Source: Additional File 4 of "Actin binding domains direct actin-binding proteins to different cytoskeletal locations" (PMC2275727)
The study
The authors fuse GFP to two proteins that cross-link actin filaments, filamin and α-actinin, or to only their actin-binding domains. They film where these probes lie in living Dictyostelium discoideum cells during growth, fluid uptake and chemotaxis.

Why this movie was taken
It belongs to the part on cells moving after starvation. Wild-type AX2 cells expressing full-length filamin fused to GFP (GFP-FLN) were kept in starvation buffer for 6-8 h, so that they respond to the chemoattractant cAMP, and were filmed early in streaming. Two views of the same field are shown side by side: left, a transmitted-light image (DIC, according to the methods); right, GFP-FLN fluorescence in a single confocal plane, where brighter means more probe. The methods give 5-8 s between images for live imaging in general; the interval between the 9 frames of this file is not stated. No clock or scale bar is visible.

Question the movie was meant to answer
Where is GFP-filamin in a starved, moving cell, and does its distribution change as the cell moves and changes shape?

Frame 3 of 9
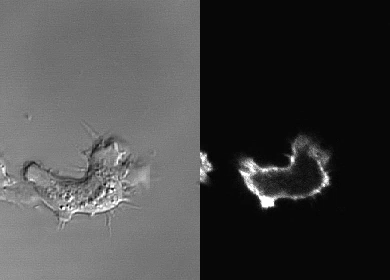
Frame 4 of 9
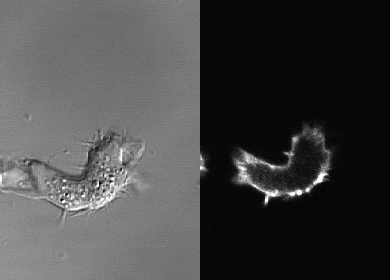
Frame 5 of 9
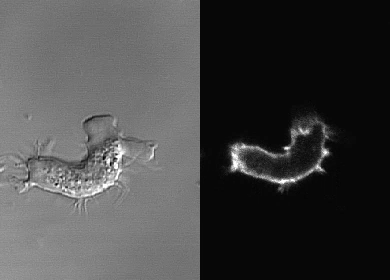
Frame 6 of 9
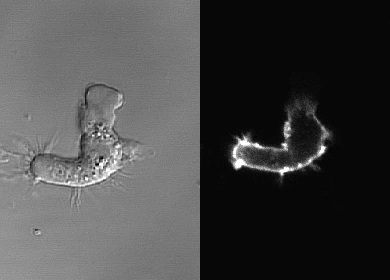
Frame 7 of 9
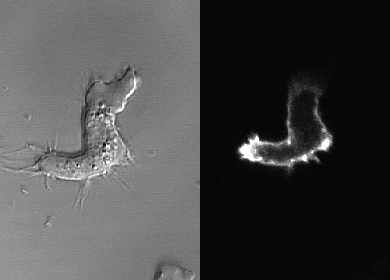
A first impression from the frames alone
Filamin invades a stalled lobe, condenses to a rim, then to a cap: an ordered switch from protrusion to rear. Frames: the lobe is filamin-rich at its base but nearly dark in its outer third in frame 3. GFP-FLN reaches the edge as two tufts in frame 4, forms a cortical band in 5, a sharp rim in 6, and a solid cap in 7 as the end draws in. Filamin thus reaches the tip two to three frames before clear retraction. Inference: filamin loading may accompany or help the change from growth to retraction, rather than only resulting from compression. A tip settling into focus could explain frames 3 to 4, but less easily the later ordered steps.

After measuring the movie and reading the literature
Filamin refills one stalled lobe before it shrinks
In one crawling amoeba, a clear lobe was refilled by the actin cross-linker filamin before being pulled in, but in two other withdrawing protrusions filamin did not clearly arrive first, so no general trigger for retraction is shown.

What could not be tested comes first. There is one left lobe, an unknown frame interval, no volume dye, membrane marker or myosin, and no filamin-null comparison. Whether filamin helps retraction is untested.

What is seen is real. A starved cell puts out a blunt, granule-free lobe at its left end, against a neighbour. In frame 3 its outer part is nearly dark (3.4 grey levels) over a bright base; the same zone reads 47.7, 117, 128 and 138 in frames 4-7. The tip hardly moves in frames 3-6 and clearly draws in at 7-8 (by eye). Panel alignment is uncertain: with boxes shifted up to 4 px, dark frame 3 and filled frame 5 still separate, but frames 3 and 4 do not. Filamin is thus securely at the edge by frame 5, two frames before clear retraction. The cap in frame 7 is different: measured terminal signal does not rise from frame 6 while the area falls from 526 to 400 px, so crowding may explain it, although clipping makes this a lower bound. The end was filamin-rich before the lobe appeared, so this was not a simple front-to-rear switch.

Does filamin come first elsewhere? The left lobe is 1 of 3 withdrawing protrusions that I could order. In Additional File 5 an old front stands still for over ten frames, nearly free of filamin, while alpha-actinin brightens there. Retraction starts at frames 22-23. At 3 sd, filamin crosses baseline at 23-28 and never before retraction in 12 settings; it reaches a quarter of body level only at 30-39. A looser 2-sd rule gives up to a one-frame lead in 4 of 12, so the two are best called near-simultaneous. In the main movie the right lobe loses its DIC edge between frames 5 and 6 with distal filamin still at 1.9 and 0.4, although it may be thin or out of plane, and the frame 6 box may lie beyond it.

The best reading is ordinary: a clear protrusion gains a new filamin cortex, then is withdrawn and crowded. The source paper describes the first step in Figure 4, shows polarized filamin in Figures 6, 8 and 9, and prints these frames in Figure 7 without discussing this lobe. A bleb cycle (PMC4632591) or a lobe partly out of focus remains possible. Neutrophil filamin-A is needed for uropod retraction (PMC3808352), which does not show arrival order.

Filamin loading accompanies the change in this one lobe. That it triggers retraction is not shown, and what is left as new is small.

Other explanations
1. Bleb cycle (overlaps the best explanation), about 35%. For: smooth granule-free lobe appearing in one interval, old cortex at base, reformed cortex, retraction, as in PMC4632591. Against: no membrane marker or timing; neighbour blurs the edge. Untested.
2. Lobe out of the confocal plane in f3, about 25% as contributor. For: thick dark DIC rim, single plane, no volume dye. Against: base in focus, later narrowing of the band. Untested.
3. Filamin helps cause the switch, about 8%. For: order in 1 of 3 measured protrusions. Against: right lobe, S5 at 3 sd; no perturbation. S5 at 2 sd leaves a possible one-frame lead.
4. Crowding alone: likely for the f6-f7 cap (saturation caveat), unlikely for f3-f5.
5. Neighbour contact or release, about 15%. For: neighbour touches in f4, gone in f5 as the rim forms. Against: single coincidence; untestable here.

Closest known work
Nearest: PMC2275727 (opened), the source. Same: these frames, old-cortex-to-new-cortex sequence, rear enrichment. Left as new: the left lobe's own history, and timing of filamin against retraction in three protrusions.
PMC4632591 (opened, passages): bleb grows, cortex reforms, retracts; a model, no filamin timing in the passages read.
PMC6449030 (opened, passages): talin A and myosin II accumulate in a retracting aspirated Dictyostelium lobe; different proteins, imposed suction.
PMC3808352 (opened, passages): filamin-A in the neutrophil uropod is needed for its retraction; a role, not arrival order.
PMC8415421 (opened, passages): Dictyostelium filamin reaches the cortex transiently after shear, peak 6-9 s; different stimulus.
PMC4598863 (opened, passages): formin A builds the rear cortex and moves to new ends in repolarizing cells; different protein.
PMC7725310 (opened, passages): pseudopod stop depends mainly on size; no filamin in passages shown.

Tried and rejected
Automatic DIC-fluorescence registration gave inconsistent dx. First S5 tip tracking missed the dim tip in f1-f8 and was redone. My first draft said S5 filamin rises after retraction, from one setting (onset 26 against 24); 12 settings showed it is setting-dependent and near-simultaneous, so that claim was narrowed. Windows of 28 px let the bright base enter the measured area. S5 lagged correlation was broad (0.58-0.63 at lags 0 to 4, positive sign not used to infer order). S5 red/green not used for onset: alpha-actinin itself rises in the tip and is no volume dye. Half-maximum time in S5 was never sustained. Automatic DIC extent of the right lobe in f6-f8 (154-155) is set by debris near x 152, so the loss of the strong edge was used instead. S1 cannot test a dark stage.

